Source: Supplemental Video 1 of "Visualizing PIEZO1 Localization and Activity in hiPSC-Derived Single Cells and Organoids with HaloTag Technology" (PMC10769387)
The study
The authors use CRISPR to fuse a HaloTag to the C-terminus of both endogenous copies of PIEZO1, a mechanically activated ion channel, in human induced pluripotent stem cells (WTC-11 line). They differentiate these into several cell types and organoids and image the channel with fluorescent HaloTag ligands.

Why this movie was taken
It is part of the basic description of the labelled channel in differentiated cells; companion movies show a keratinocyte and a neural stem cell. One live endothelial cell derived from the PIEZO1-HaloTag stem cells is shown in a single greyscale panel. The signal is JF646 HaloTag ligand, which binds covalently to the tag and is not calcium-sensitive, so brightness does not report channel opening. Imaging is by TIRF microscopy, which excites only a thin layer next to the coverslip, at 37 °C. No stimulus or drug is mentioned. Acquired at 10 frames per second for 2 min; the file has 360 frames and the printed clock runs from 00:00 to 01:59 min. Scale bar 10 µm.

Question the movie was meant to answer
How is labelled PIEZO1 distributed in a living endothelial cell, and how does the signal behave over time?

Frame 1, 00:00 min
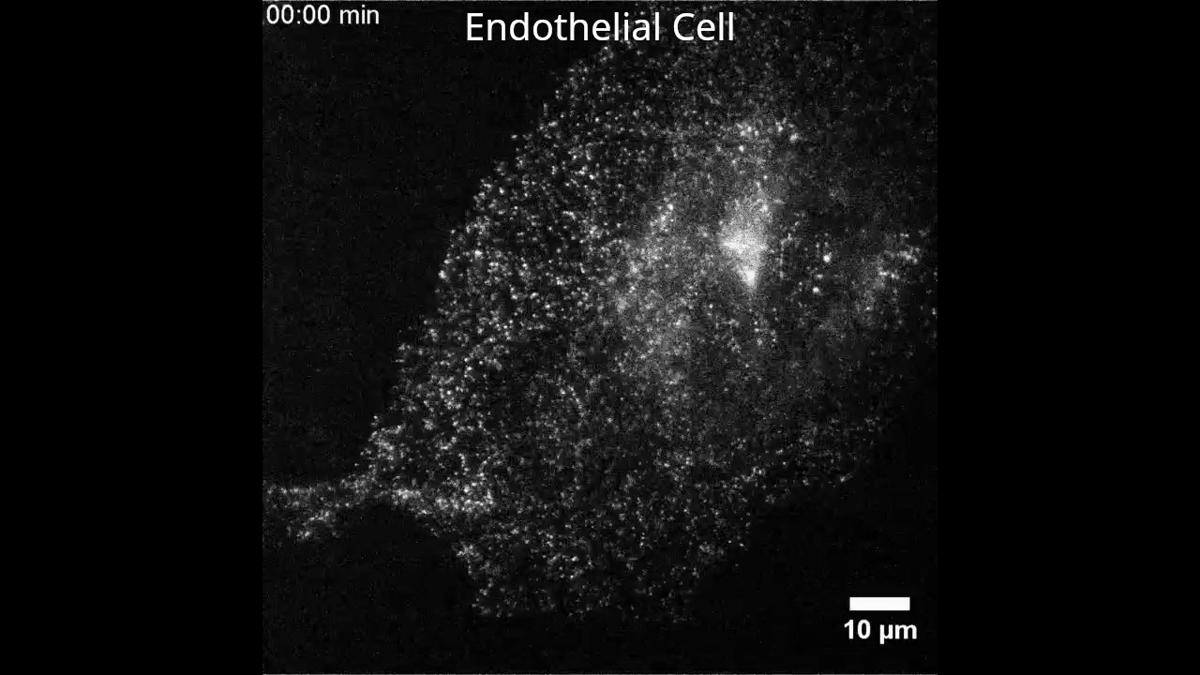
This spread endothelial cell carries endogenous PIEZO1 in many small, separate puncta across its adherent surface, rather than in a continuous sheet or a few large patches. PIEZO1 is a trimer whose curved blades bend the membrane into a dome. In other work, rising membrane tension flattens the blades and opens a cation pore, and the resulting calcium entry helps endothelium sense blood flow and align its cells. Because both gene copies carry the tag, JF646 should report the cell's own PIEZO1 at native expression levels; it shows where channels are, not whether they are open.

The puncta extend to the cell margin and into the narrow process at one side, and look brightest and most distinct in the thin periphery. TIRF places most of them at or just above the basal membrane. Each is probably one trimer or a small cluster, though a near-membrane vesicle would look alike. Toward the cell centre, puncta sit in a diffuse haze with one intense patch roughly 10 µm across, probably internal membranes such as ER or Golgi near the nucleus, although autofluorescence or retained dye could contribute.

With no stimulus mentioned, the cell is in its baseline adherent state. The recording will test whether puncta diffuse, stay anchored or disappear; one frame cannot say.

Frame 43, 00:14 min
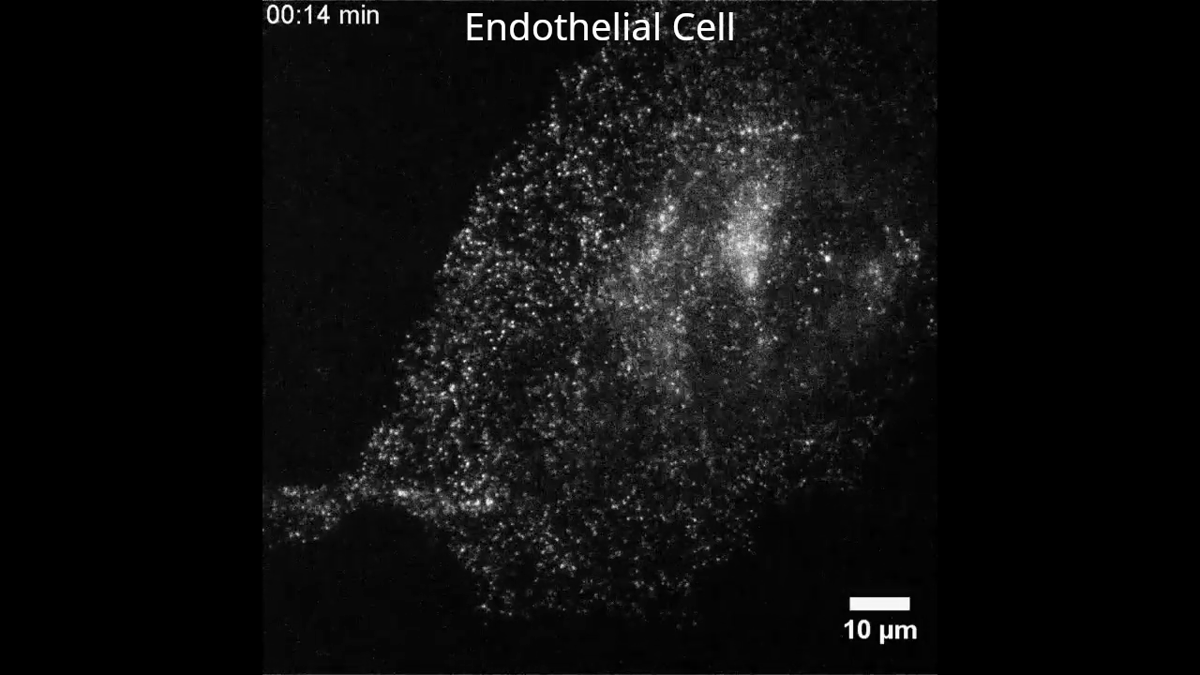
PIEZO1 puncta appear to be rearranging across the basal membrane while the cell itself holds still. Over 14 s the margin and side process barely move, yet the fine pattern of peripheral puncta is largely redrawn, with no visible drift toward the edge or the centre. This fits lateral diffusion. In other cells, PIEZO1 diffuses at roughly 0.01 to 0.1 µm²/s, enough to carry a channel about 1 to 2 µm in this time, comparable to the spacing here. Vesicle turnover, blinking and bleaching could also change the pattern, and single puncta cannot be followed with certainty at these intervals.

Not all signal is mobile: two bright spots beside the central patch and a short oblique row of puncta keep their places, so they may be anchored channels or stationary organelles. The central patch also stays put, as expected of an internal compartment, but it dims. Puncta dim modestly too, so JF646 bleaching is likelier than PIEZO1 export.

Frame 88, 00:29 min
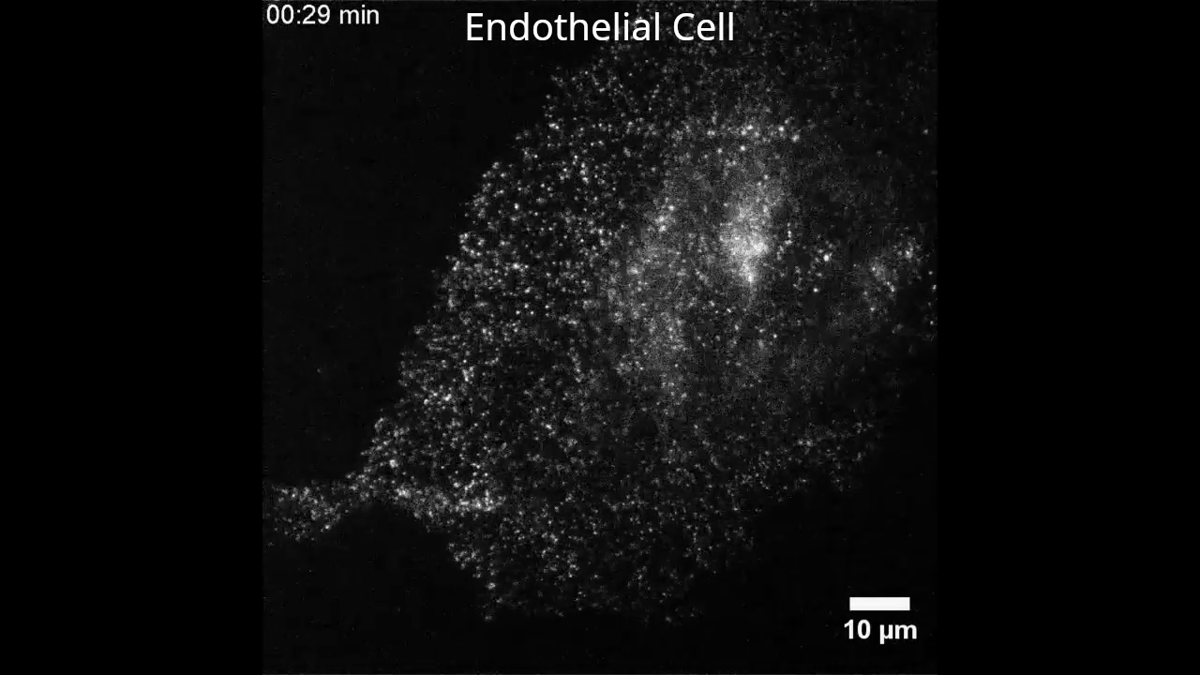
PIEZO1 stays in what looks like a steady state: individual puncta keep rearranging while the cell-wide distribution holds. Over these 15 s the peripheral pattern is redrawn again, yet puncta remain dense up to a nearly stationary margin and into the side process, with no net build-up at the edge or around the centre. Random lateral movement, with any membrane delivery and removal roughly balanced, would produce this. Such mixing probably lets a limited number of channels sample tension across the basal surface.

A less mobile population is now better supported. The oblique row, the spots beside the central patch and a small bright group at the edge of the neighbouring haze all persist. Cytoskeletal or adhesion tethering could hold channels there, but slow-moving organelles remain possible. The haze and the peripheral puncta each lose slightly under a tenth of their signal, as continued JF646 bleaching would produce, while the central patch changes least. Nothing suggests that the patch is emptying toward the surface.

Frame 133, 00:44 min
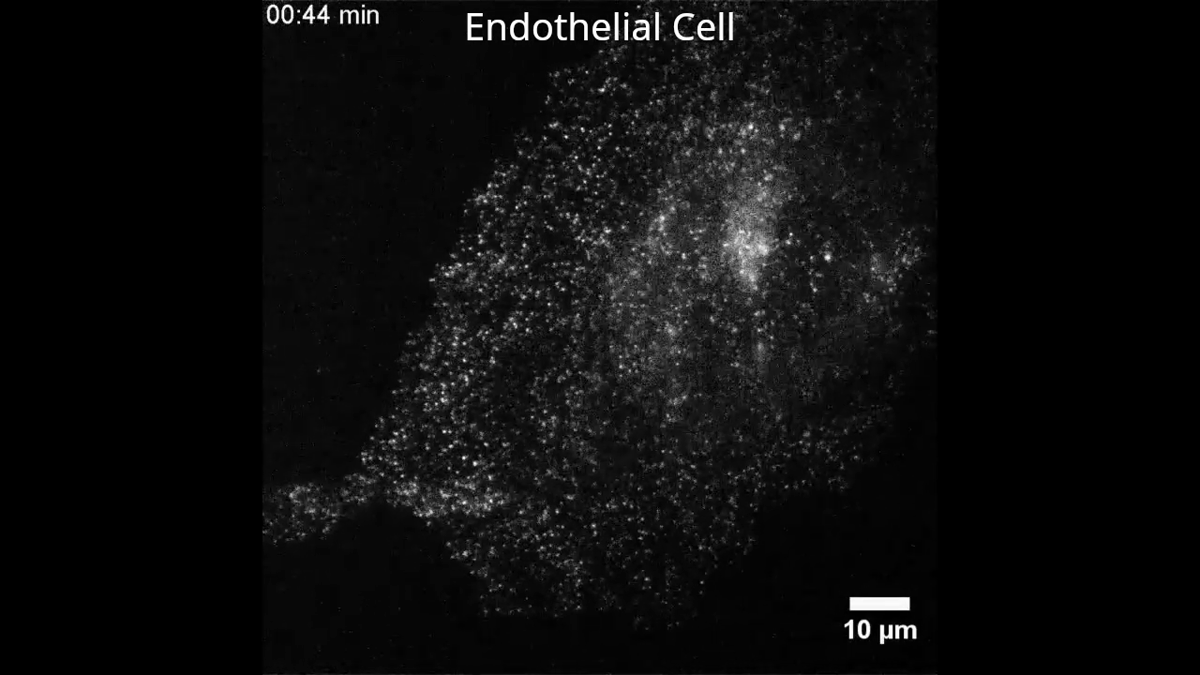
PIEZO1 keeps exchanging positions locally while the cell holds its overall distribution. Most of the peripheral pattern is redrawn within a few seconds, faster than the earlier intervals could show, but not all of it: after 3 s roughly three in ten peripheral puncta are still in place. Diffusion at the published rates would move a channel somewhat under 1 µm in that time, enough to scramble puncta this closely spaced, although blinking could contribute. The margin and side process stay nearly still and remain populated, so there is no sign of net migration, retraction or large-scale clustering.

The less mobile population is therefore larger than the few brightest sites. Both bright spots beside the central patch hold their places, and so does the small group at the edge of the haze, whose puncta trade brightness without the group as a whole fading. Scattered peripheral puncta also stay put for 10 s or more. In mouse liver endothelial cells about 40% of PIEZO1 tracks were immobile [PMC12820997], so a mixed population is expected; tethered channels and docked vesicles would look alike here.

The haze and peripheral puncta dim by roughly 15% and the central patch by less, without matching gain at the surface, so bleaching is still likelier than export.

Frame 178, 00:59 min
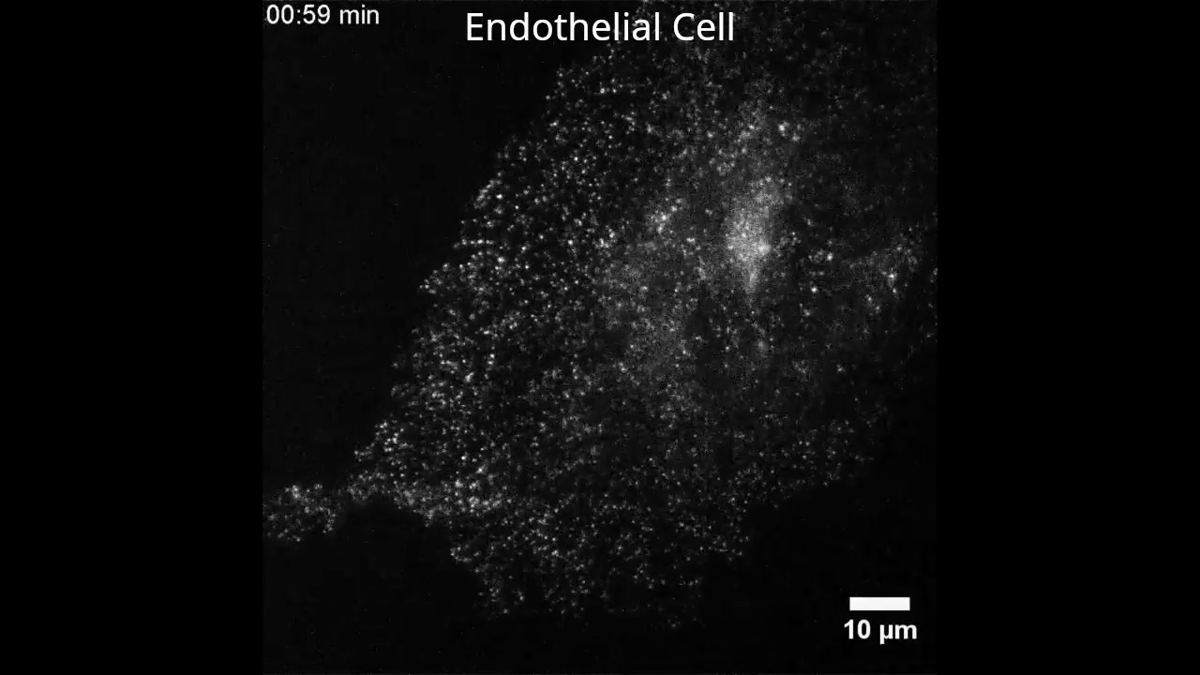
PIEZO1 remains in its baseline steady state: puncta keep trading places across the basal membrane while the cell holds its shape and channel distribution. Most of the peripheral pattern is again redrawn within a few seconds, though about a third of puncta remain in place after 3 s. There is no wave, directed flow or build-up at the nearly stationary margin. The side process stays populated too, as expected if lateral mixing continues without any large change in adhesion or channel delivery.

The small group at the edge of the haze has now held its position for about a minute while nearby puncta reshuffle, which favours a local tether or a stationary organelle. The two spots beside the central patch also remain. They are now similar in brightness and alternate from frame to frame in which is stronger, as blinking, small height changes or channel exchange would produce.

The haze is slightly dimmer and the central patch persists, still with no matching gain at the surface, so slow bleaching remains the simplest reading.

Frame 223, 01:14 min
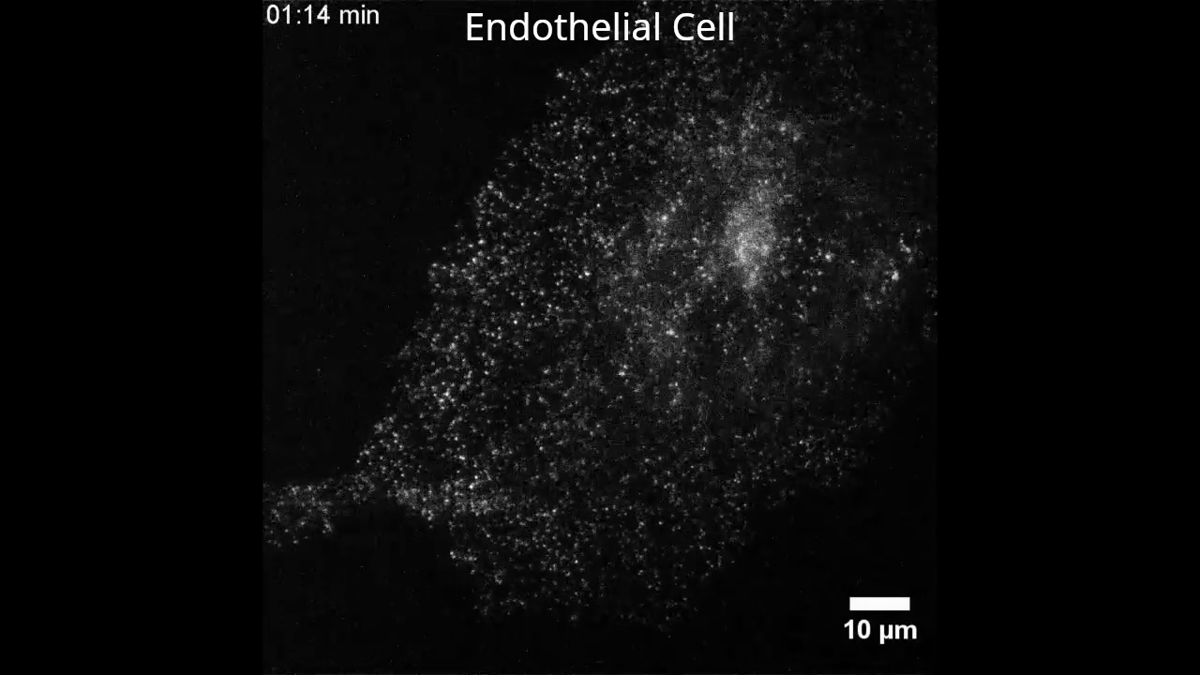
The cell remains at baseline, with most PIEZO1 puncta still reshuffling across the basal membrane within seconds, and no directed flow or large-scale clustering develops. The margin and side process hold nearly still and stay populated, so the cell's attachment has not visibly changed.

The less mobile population persists. The group at the edge of the haze keeps its position and both spots beside the central patch remain, although the lower one is now clearly fainter. In the periphery, something like one punctum in six stays at its site for 10 s or more. These sites have outlasted many rounds of nearby rearrangement, but a local tether and a stationary organelle still look the same here.

Puncta, haze and central patch are all somewhat dimmer by the end, without obvious emptying of any region. Because each PIEZO1 trimer can carry up to three JF646 dyes, bleaching could dim a punctum before it vanishes, so channels need not be leaving the membrane.

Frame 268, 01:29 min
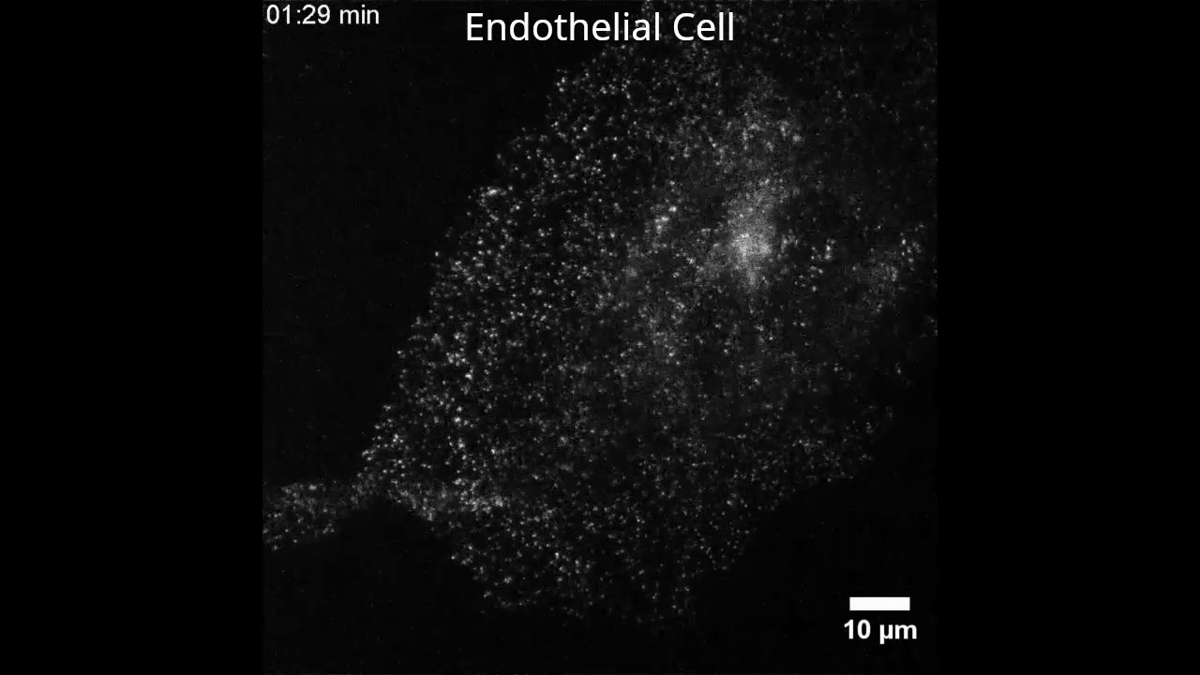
PIEZO1 continues its baseline exchange: most puncta over the thin periphery are redrawn within a few seconds, while about a third are still in place after 3 s and the cell's outline and side process stay almost still. Nothing suggests directed flow or a cell-wide change in channel delivery.

The less mobile sites deserve most attention. The group at the edge of the haze is weaker early in the interval, then becomes a short, bright oblique cluster in the same place. Channels could be exchanging through a tethered site, or an organelle could be moving slightly within the TIRF field. A small group of puncta at a bulge in the free margin also recurs in place although its internal pattern changes, which fits a site that retains channels only briefly. In mouse fibroblasts, PIEZO1 is less mobile where puncta gather in structures resembling focal adhesions [PMC12820997], but without an adhesion marker a membrane fold is equally possible.

The haze is fainter and the central patch remains, with no compensating surface gain, so gradual bleaching still fits best.

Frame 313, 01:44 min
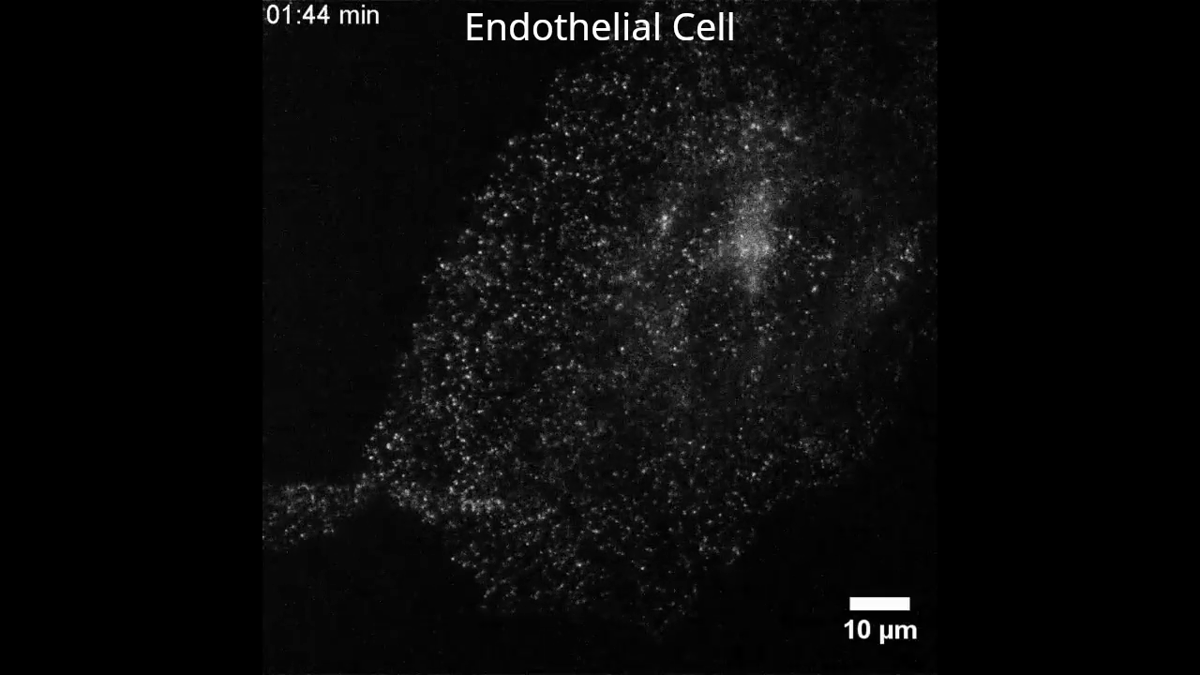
PIEZO1 is still at baseline, with most puncta reshuffling within seconds, and about a third still in place after 3 s, over a cell whose margin and side process barely move. No directed flow or large-scale clustering appears, so continued lateral mixing beside a slower population still fits best, with blinking as a possible contributor.

The less mobile sites now differ in how long they last. The group at the edge of the haze stays in place throughout, but its puncta change in number and brightness, and it ends as a smaller focus. That would fit channels exchanging at a lasting tether, or an organelle shifting slightly in the TIRF field. The group at the bulge in the free margin, by contrast, loosens partway through and is no longer distinct at the end. This weakens the idea of a long-lived anchor or fixed fold there and favours brief retention or chance crowding.

Puncta and haze are modestly dimmer while peripheral coverage remains, again consistent with slow JF646 bleaching rather than channel redistribution.

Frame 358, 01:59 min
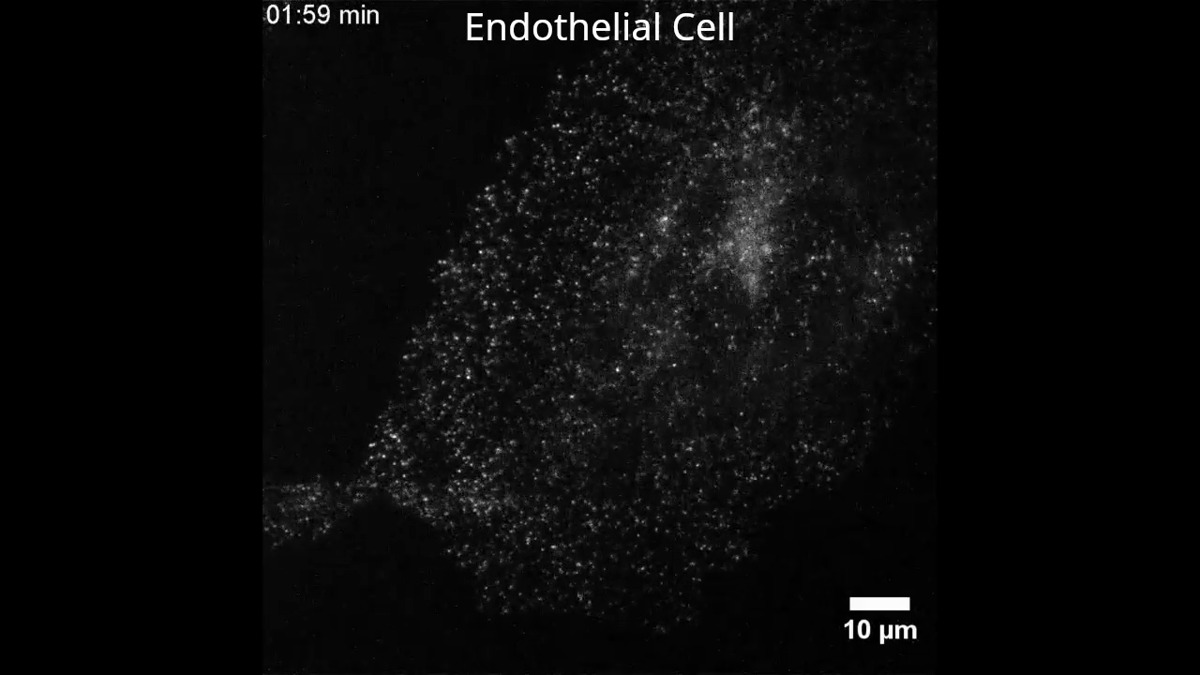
PIEZO1 ends the recording at baseline: most puncta still reshuffle within seconds, while the cell's margin and side process barely move and stay populated.

A slower population is also spread through the thin periphery. One bright punctum there holds its place throughout these 15 s, as it has for more than a minute, wandering by only about 0.1 µm while its neighbours rearrange, and roughly one peripheral punctum in five keeps its site for 10 s or more. Slow channels or small clusters are therefore not confined to the central haze, although docked vesicles are possible. The group at the edge of the haze also keeps its site, changing brightness and ending more compact. Having lasted through the movie, it is unlikely to be chance crowding, but tether and organelle remain indistinguishable.

The central patch loses some of its bright core and the haze fades, with no surface gain, which still favours slow bleaching over export. Overall, this unstimulated cell combines a widespread, mobile PIEZO1 population with many sites that hold channels for tens of seconds or longer. A calcium reporter would be needed to show channel activity.

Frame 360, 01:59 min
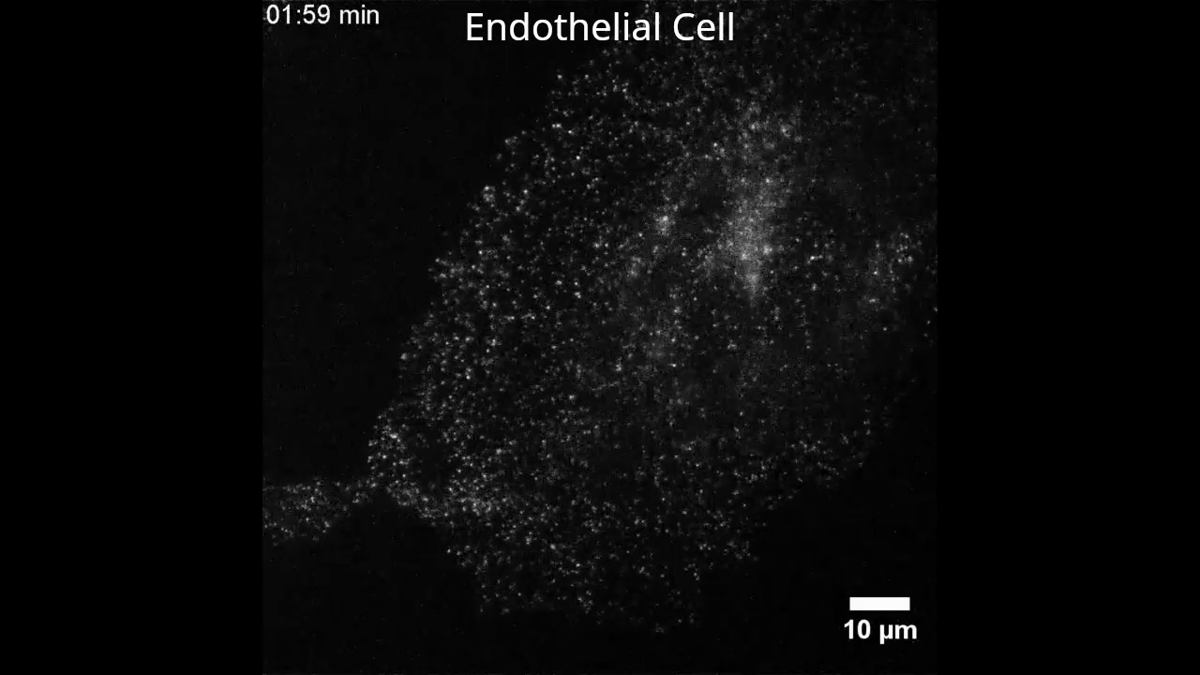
The cell does not visibly change over this interval of under a second, but the short gap tests the mobility reading. Many PIEZO1 puncta can now be matched directly: more than half of those in the periphery stay in place or shift only slightly, while others change in brightness, appear or vanish. At published diffusion rates a channel would move only about 0.2 to 0.5 µm in this time, so short-term persistence followed by reshuffling over seconds fits lateral diffusion better than wholesale blinking.

Brightness fluctuation contributes too. One bright punctum beyond the haze, toward the cell's lower edge, loses about a third of its signal almost in place, while a neighbour about 10 µm away holds steady. That site was much dimmer only a second or two earlier, so blinking, or channels passing close to one another, explains the fall better than permanent dye loss. The group at the edge of the haze and the central patch also remain, with differences no larger than frame-to-frame flicker.

